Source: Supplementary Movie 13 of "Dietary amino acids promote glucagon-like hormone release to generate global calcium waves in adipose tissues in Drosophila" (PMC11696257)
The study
The authors image calcium in the fat body, the fly equivalent of liver and adipose tissue, in living larvae, adults and cultured tissue, and test how hormones and diet affect it.

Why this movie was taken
It is part of the diet-switch experiments in freely moving animals. Early third-instar larvae were kept on plain agarose for 9 h, then on 2% sucrose, then moved to a test food. Lpp>GCaMP5G labels the fat body with a calcium sensor (brighter when calcium rises), shown on a linear pseudocolour intensity scale. There are three rows. Left panels: larvae on 2% sucrose (2%Suc). Right panels, after transfer: 2% sucrose again (top), agarose without nutrients (Starv, middle), 2% sucrose plus 10% Tryptone, a protein-rich food (2%Suc+10%Tryp, bottom). Left and right were recorded one after the other, though they play side by side. Stereo fluorescence microscope, one frame every 5 s; the clock runs from 00:00 to 06:35 (min:s). The scale bar is probably 2 mm, as in the matching figure.

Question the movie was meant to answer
Does fat body calcium activity differ between foods, and if so, how and where in the larvae?

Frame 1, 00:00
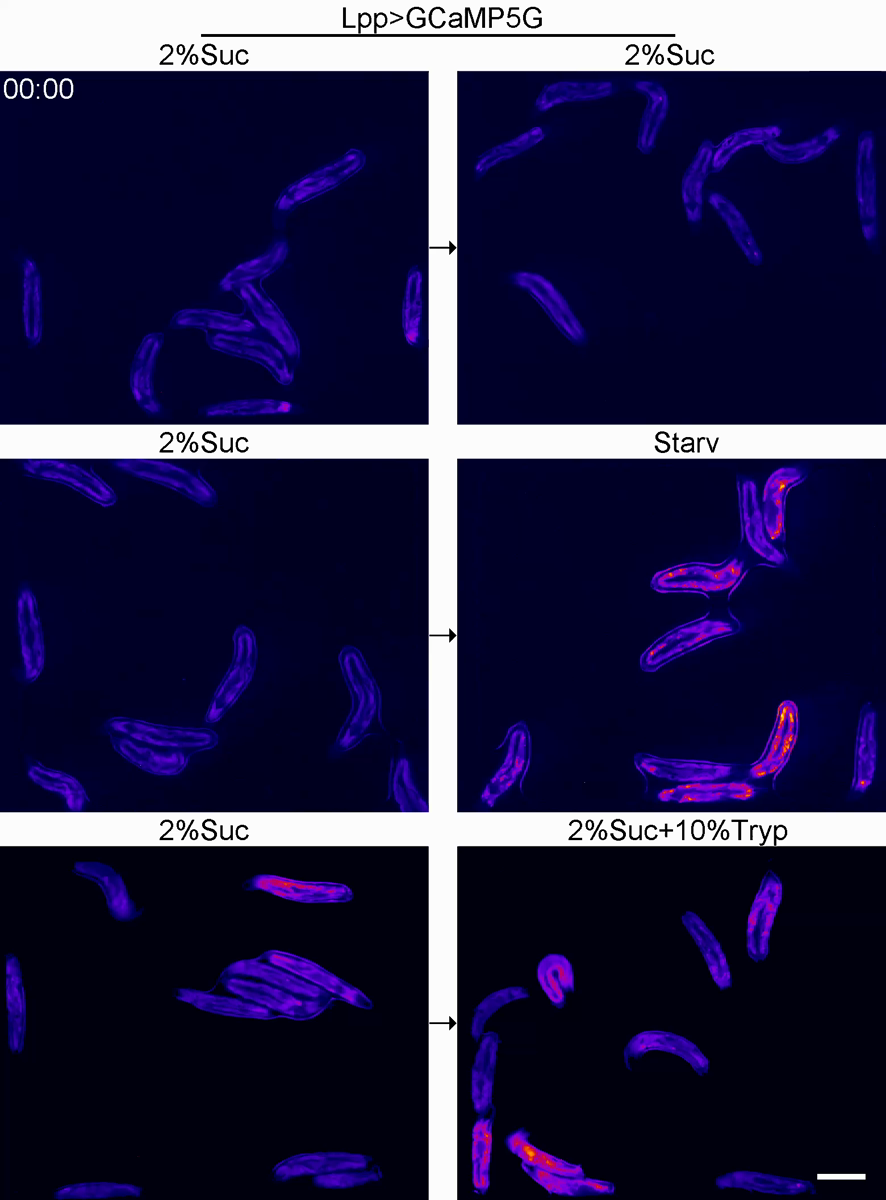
The larval fat body runs as paired, flat sheets of large adipocytes along both flanks, which is why each animal shows two lengthwise bands of GCaMP5G signal around a darker middle. These cells store lipid and glycogen, sense amino acids and sugar, and are bathed in hemolymph, so circulating hormones reach them all. In other work, adipokinetic hormone (AKH), the fly's glucagon-like peptide, acts through its G-protein-coupled receptor to release stored calcium and promote fuel mobilisation, and gap junctions can carry calcium signals between neighbouring cells. The experiment asks whether removing sugar or adding protein changes this activity in intact, crawling larvae.

On sucrose, most fat bodies are at low, fairly even calcium, although one larva in the tryptone group's "before" panel already has a strongly raised band, so sucrose does not silence every animal. After transfer to sucrose again, calcium stays low. In several starved larvae, calcium is high in small, separate foci strung along the lobes, suggesting that local cell groups are active while their neighbours are not. On tryptone, calcium is raised more broadly in some animals, including the curled one, while others remain dim. Whether these are sustained states, pulses or travelling waves cannot be judged from one frame.

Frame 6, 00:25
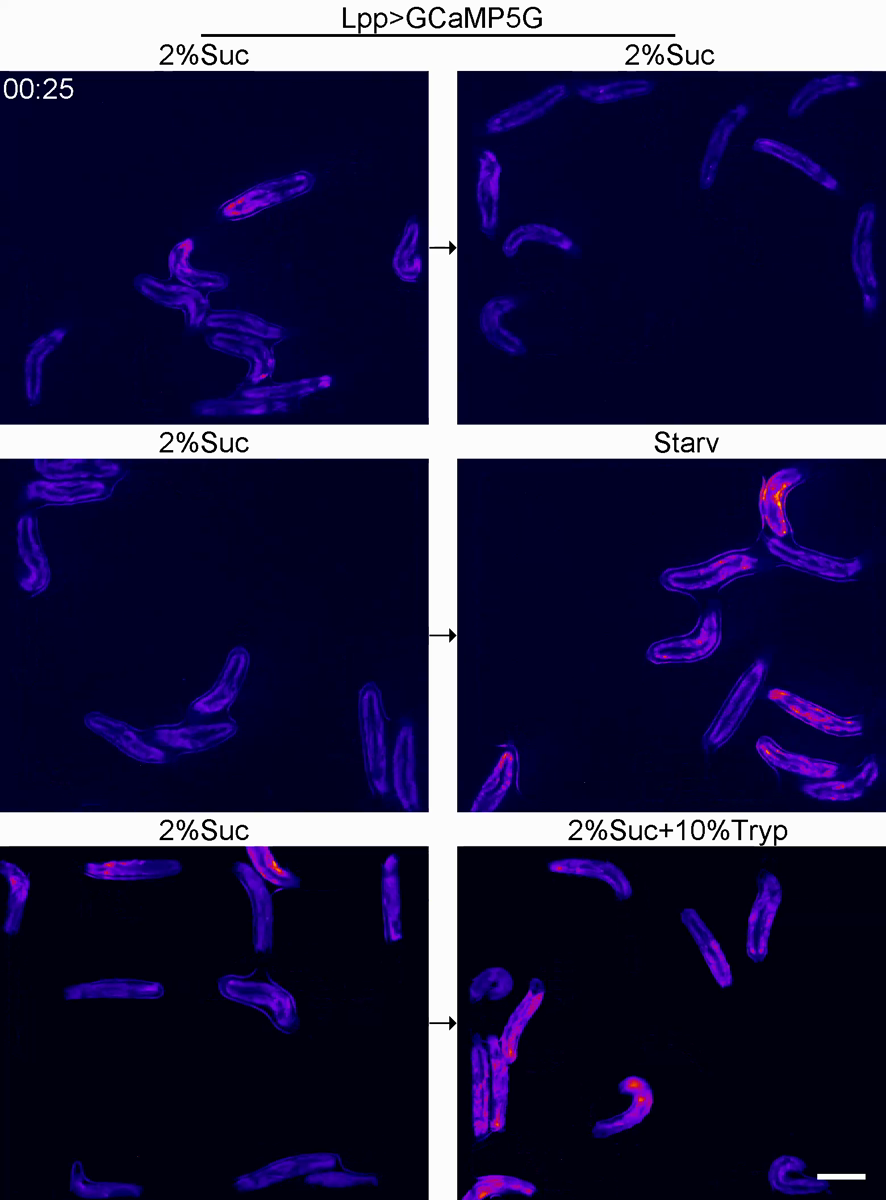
Calcium activity in the fat body turns out to be dynamic and regional, with stretches of a lobe switching between low and high calcium within seconds. The clearest case is a tryptone larva that barely moves: its fat body starts dim, then calcium climbs toward one end within about 10 s and stays raised there at 00:25, while its stationary neighbour loses some of its earlier signal. Because neither animal changes posture much, bending or tissue overlap cannot easily explain this.

In starvation, foci last 25 s in the uppermost larva but fade in the one beside it, so activity is not synchronised between animals. Hemolymph-borne hormone should reach all adipocytes, so this patchiness probably reflects local differences in store release or cell coupling; a travelling wave is not yet demonstrable.

Sucrose animals also respond: one larva in the top "before" group develops high calcium at one end. The re-transferred sucrose larvae stay mostly low, and the starvation group's "before" larvae remain quiet.

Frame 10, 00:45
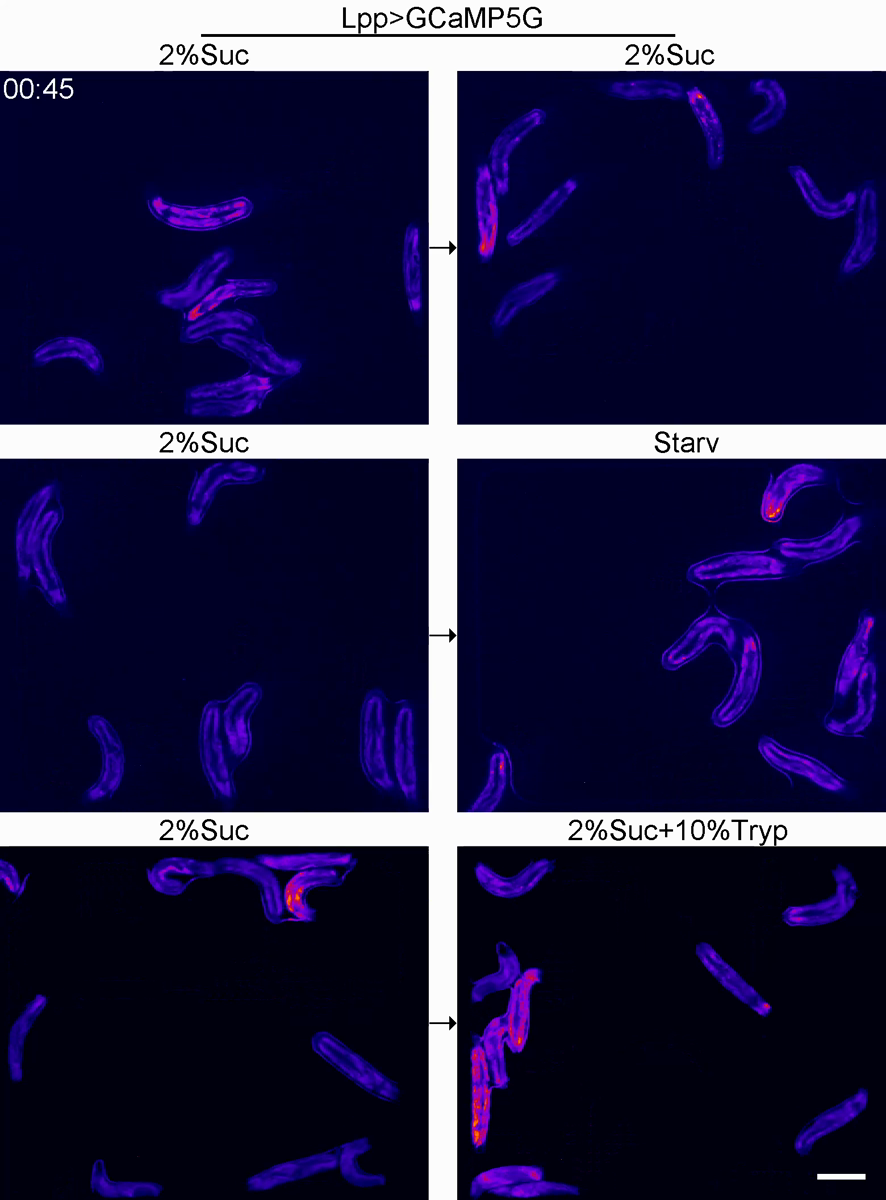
Calcium activity now moves along the fat body, so a lobe's active region is not fixed. In the nearly stationary uppermost starved larva, high GCaMP5G signal first lines much of the lobe, then is confined to one end by 00:45, while the rest returns toward baseline. Along the edge of the tryptone arena, a larva with only sparse foci at 00:25 brightens along one half by 00:30 and along most of its length by 00:35–00:40. This lengthwise order over 10–20 s fits a calcium wave, either relayed between adipocytes through gap junctions or following hormone as it arrives along the body.

Recovery is also quick: the curled tryptone larva dims as it uncurls and crawls, and most starvation foci fade. Sucrose-fed tissue fires too. In the top "before" panel, one larva's end response has spread along nearly its whole body by 00:40–00:45, a larva in the tryptone "before" panel lights most of its length by 00:30, and two re-transferred larvae develop high calcium at one end. Foods may therefore differ in how often or how far activity spreads, rather than in whether it occurs.

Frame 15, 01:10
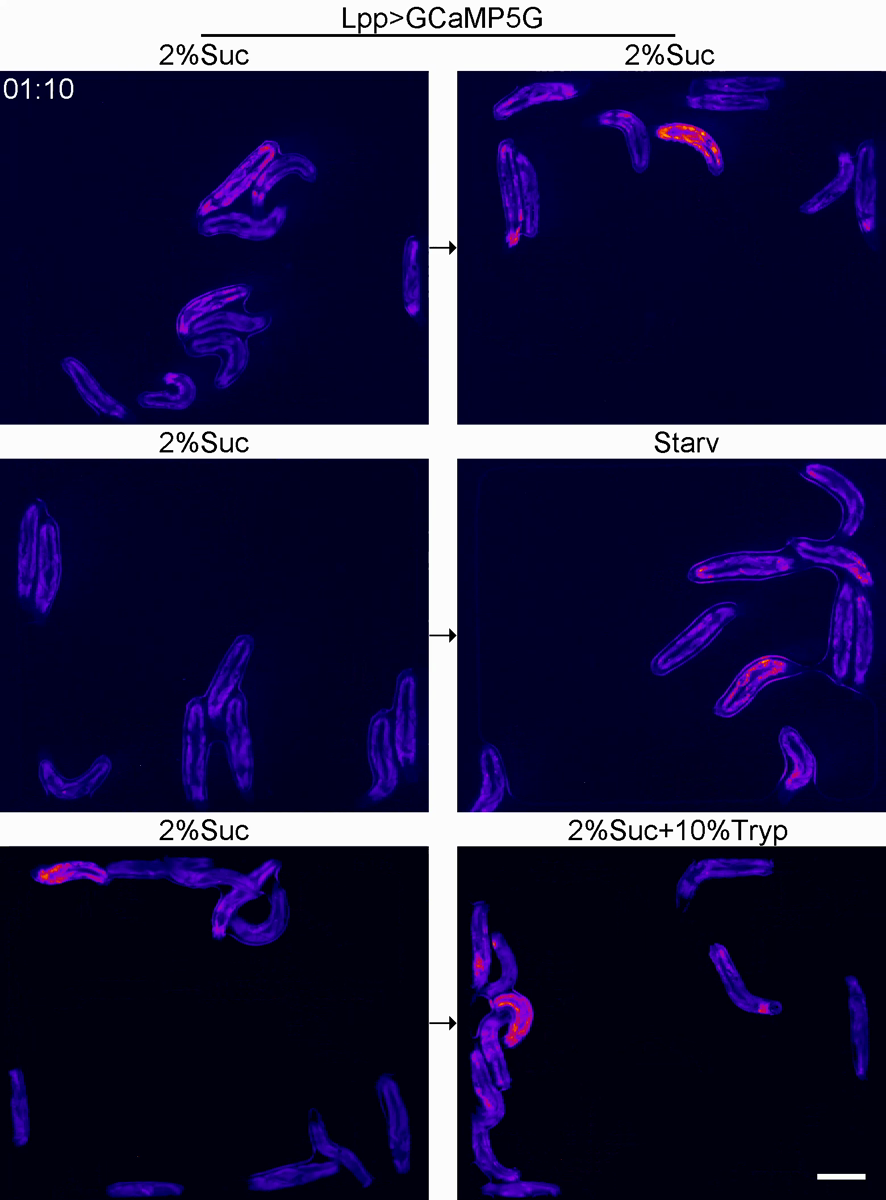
Calcium activity now spreads through nearly an entire fat body in a larva re-transferred to sucrose, so a body-wide response needs neither starvation nor protein. High GCaMP5G signal is confined to one end at 00:45, reaches about half the body by 00:55 and fills most of the length by 01:05–01:10, with the far end still lowest. Advancing over most of the body in about 25 s, the front travels at roughly 100 µm/s if the scale bar is 2 mm. That is far faster than the calcium waves of under 1 µm/s reported in fly wing discs (PMC4980486), so hormone carried along in the hemolymph is as plausible as relay purely from cell to cell.

Recovery runs in parallel elsewhere: the starved larva's end focus fades after 01:00, while a different starved larva recruits more foci along its lobe. In tryptone, one edge larva declines, whereas its neighbour stays high through curling; its calcium was raised beforehand, so bending alone cannot explain it. The starvation group's "before" larvae remain quiet, underlining strong variation between groups on the same food.

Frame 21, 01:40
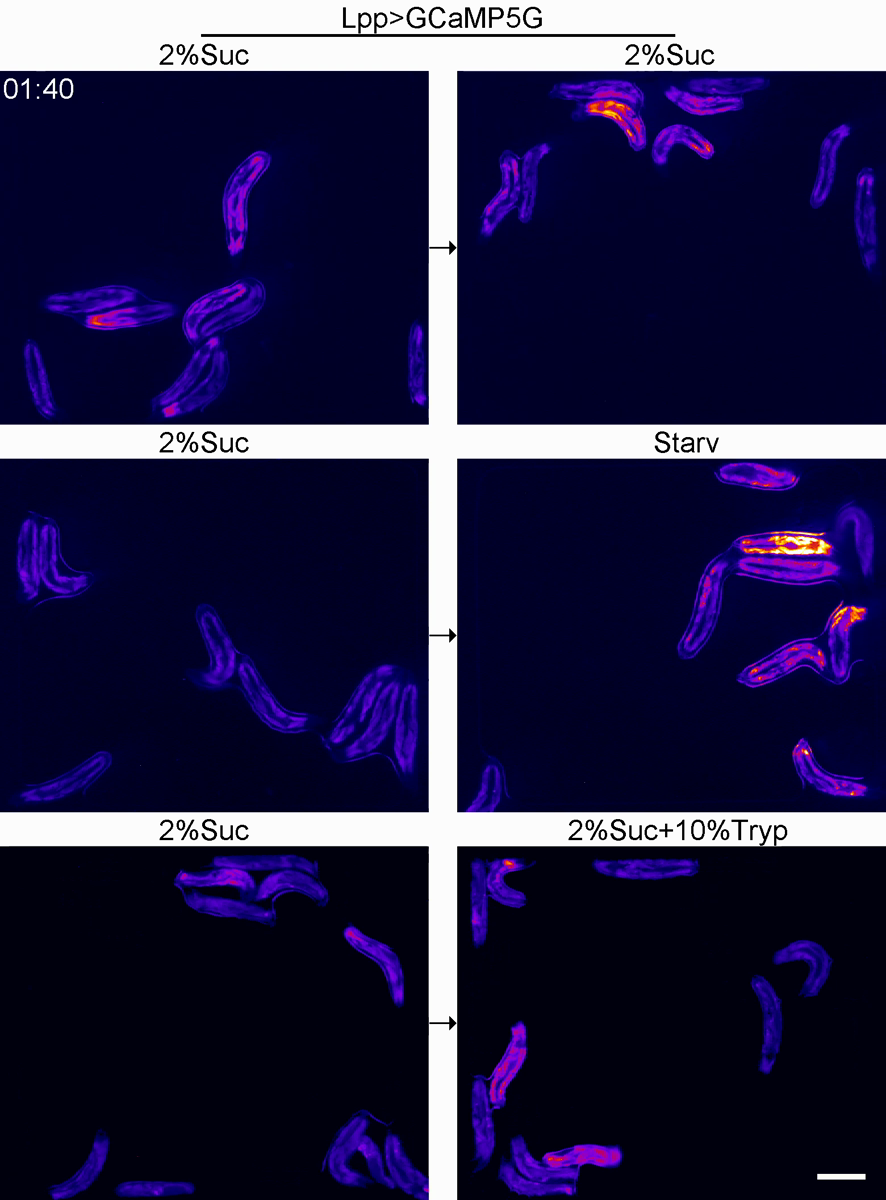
Starvation now produces the strongest calcium response so far, and it recruits the fat body progressively from one end. In a starved larva near the arena edge, GCaMP5G signal rises at one end at 01:20–01:25, occupies about half the body at 01:30, and covers most of its length by 01:40, with the originating half still high but the peak already shifting inward. Starved tissue is therefore not limited to scattered foci. Persistence behind the front suggests continued store release or calcium entry, with gap-junction relay, a hormone such as AKH, or both probably driving recruitment. A second starved larva then raises calcium at one end.

On re-transferred sucrose, the body-wide response does not simply shrink: its starting end dims and the remaining signal lies at the opposite end by 01:35–01:40. The peak thus crosses the fat body in about 45 s, as expected for a wave. A neighbour's fat body fires from one end at 01:20 and is strongest near mid-body by 01:40. The curled tryptone larva straightens yet retains moderate calcium along its body, declining gradually. The starvation group's "before" larvae stay quiet.

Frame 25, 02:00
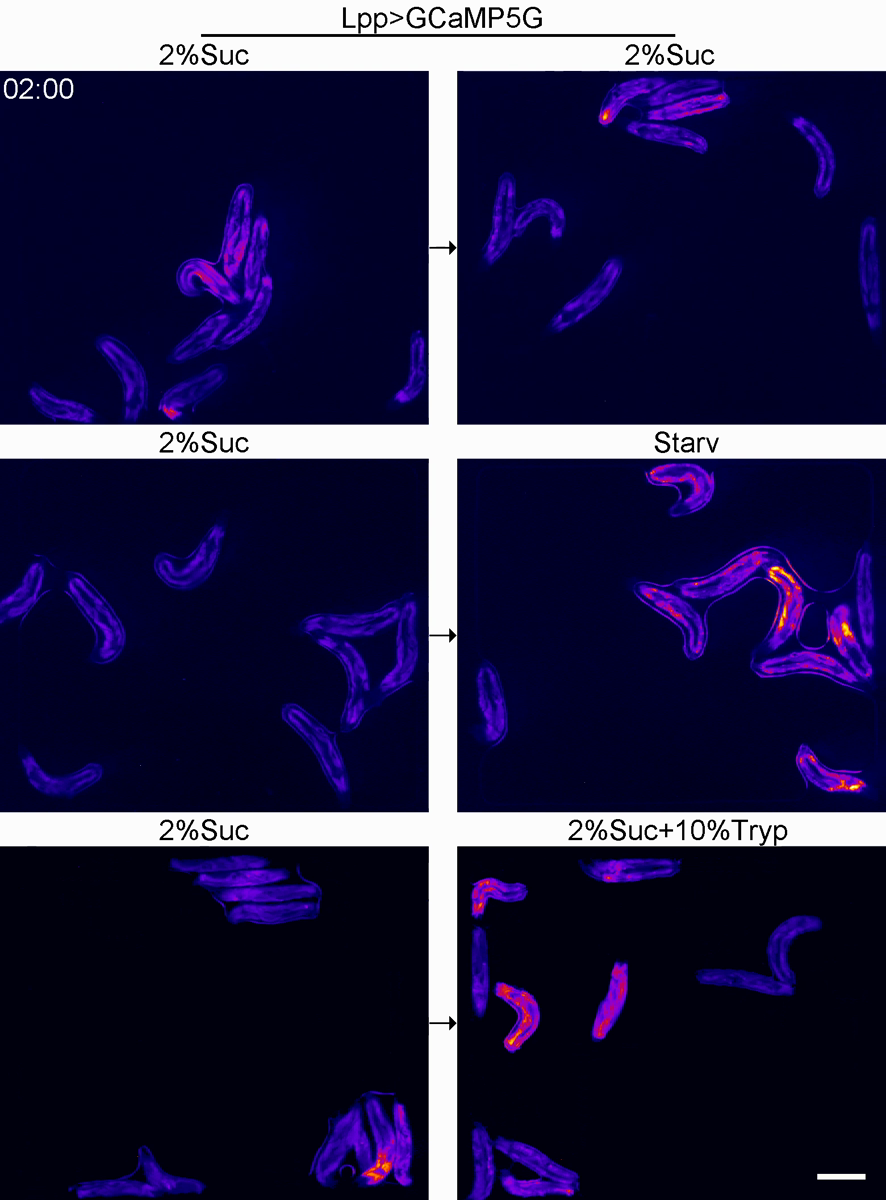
Recovery now sweeps through the strongly responding starved larva from the end that fired first. That end is dim by 01:55 while the opposite end reaches its highest GCaMP5G signal, and by 02:00 only patches remain, so the response crossed the whole fat body in about 30–35 s. Adipocytes behind the peak probably pump calcium back into stores or out of the cell. In its neighbour, activity leaves the end where it began and settles mid-body, while the lowest starved larva shifts its strongest foci to the opposite end. Starved tissue thus keeps firing in new places.

Some tryptone animals show a different pattern. Two crawling larvae hold moderate calcium along nearly the whole body, and one rises further around 01:50–01:55, suggesting sustained, tissue-wide drive rather than a passing front. A third extends its end focus over about half its length, yet two others stay dim.

On re-transferred sucrose, the second body-wide response likewise reaches its far end by 01:50–01:55 and is reduced to one tip by 02:00. A "before" larva in the tryptone group fires at one end from 01:50, so sucrose alone still permits activity.

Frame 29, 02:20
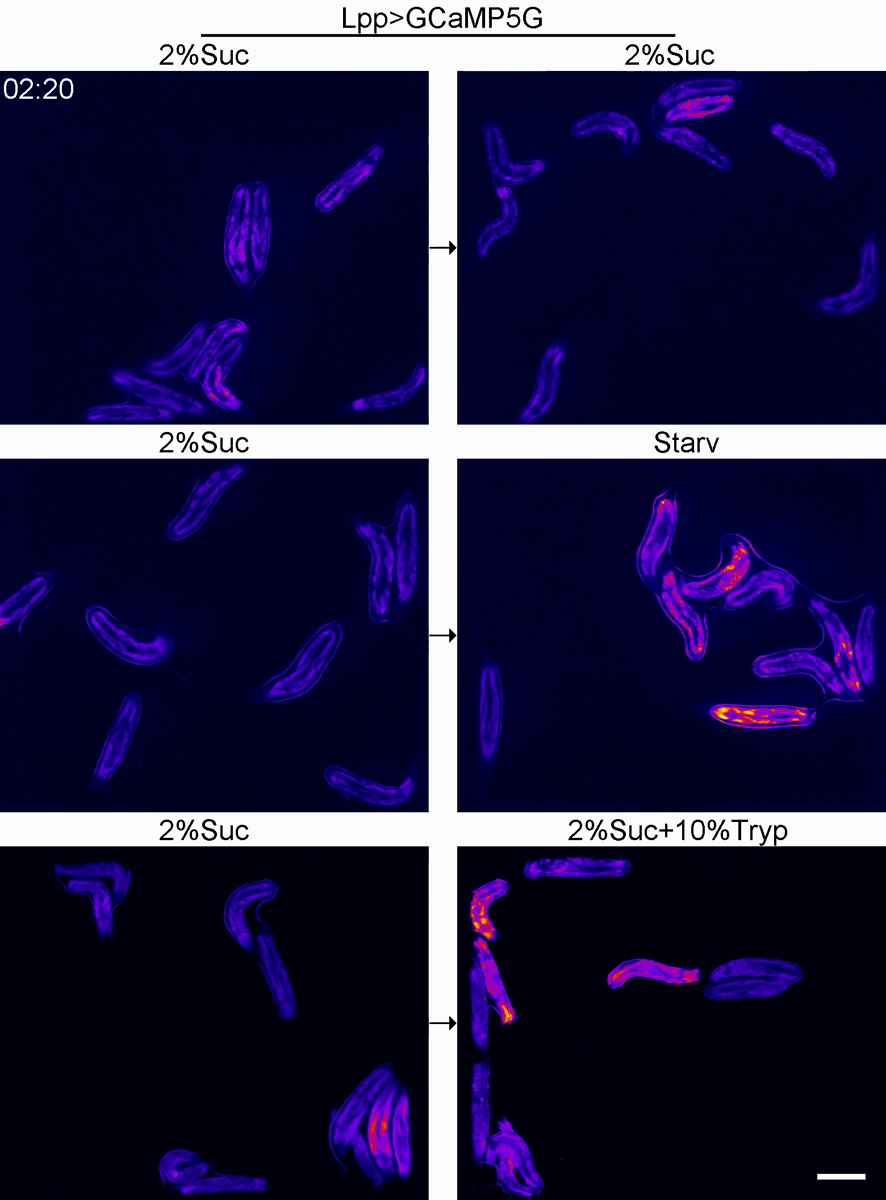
A second starved larva now recruits most of its fat body. In the lowest animal, high GCaMP5G signal stays near one end until about 02:10, then extends through 02:15 to cover nearly the whole length by 02:20, with what appears to be the originating end still strongest. This repeats the earlier end-first sequence, so local foci can precede a body-wide response, probably once enough adipocytes release stored calcium or hormone drive rises. The starved larva by the arena wall bends into a U yet stays dim, so bending alone does not raise the signal.

On tryptone, activity is less uniform than the sustained, tissue-wide drive I proposed: one crawling larva's signal becomes concentrated at one end, another keeps moderate calcium along its body, and the corner larva intensifies within the half already active. Two adjacent larvae remain dim.

On re-transferred sucrose, the end focus fades while one larva holds a modest rise. A tryptone-group "before" larva shifts activity from its end to mid-body.

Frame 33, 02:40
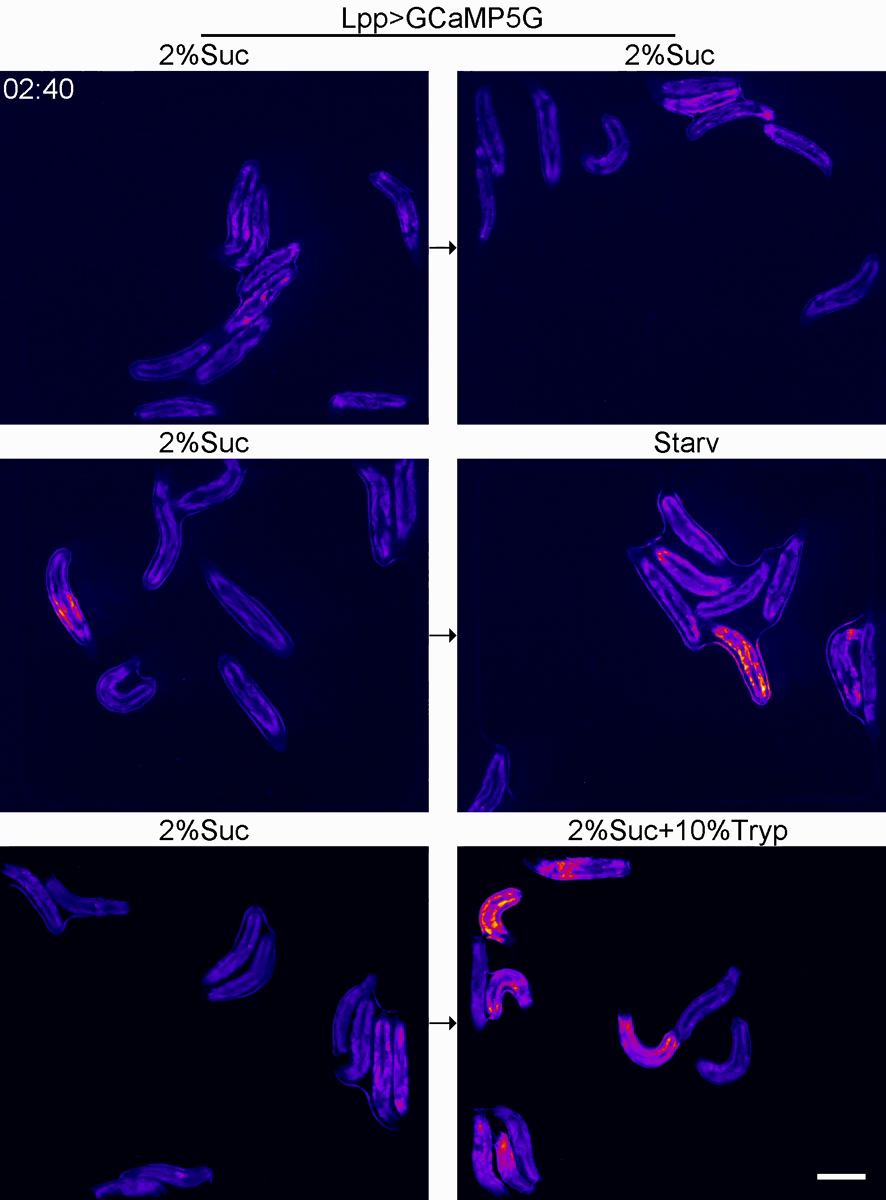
Adipocytes in the protein-fed group now sustain calcium in some larvae while recruiting new cells in others. The nearly motionless larva along the upper tryptone wall goes from dim to high GCaMP5G at one end by 02:25; that half stays active, and by 02:40 its strongest region has shifted toward mid-body while the starting tip dims. In the corner larva, activity extends from part of the body to most of its length by about 02:35. One crawler keeps moderate calcium along its body through repeated bending, yet its two neighbours remain dim, so the food alone does not set the response.

In starvation, the body-wide response holds for 20 s, breaking into bright patches along the lobes while most other larvae quieten. Continued hormone-driven store release with calcium entry could sustain it, but neither is tested here.

The starvation group's "before" larvae are no longer all quiet: one fires at an end at 02:25, then its activity moves inward by 02:40. It is a single larva, so that panel is still by far the least active. Re-transferred sucrose larvae mostly subside.

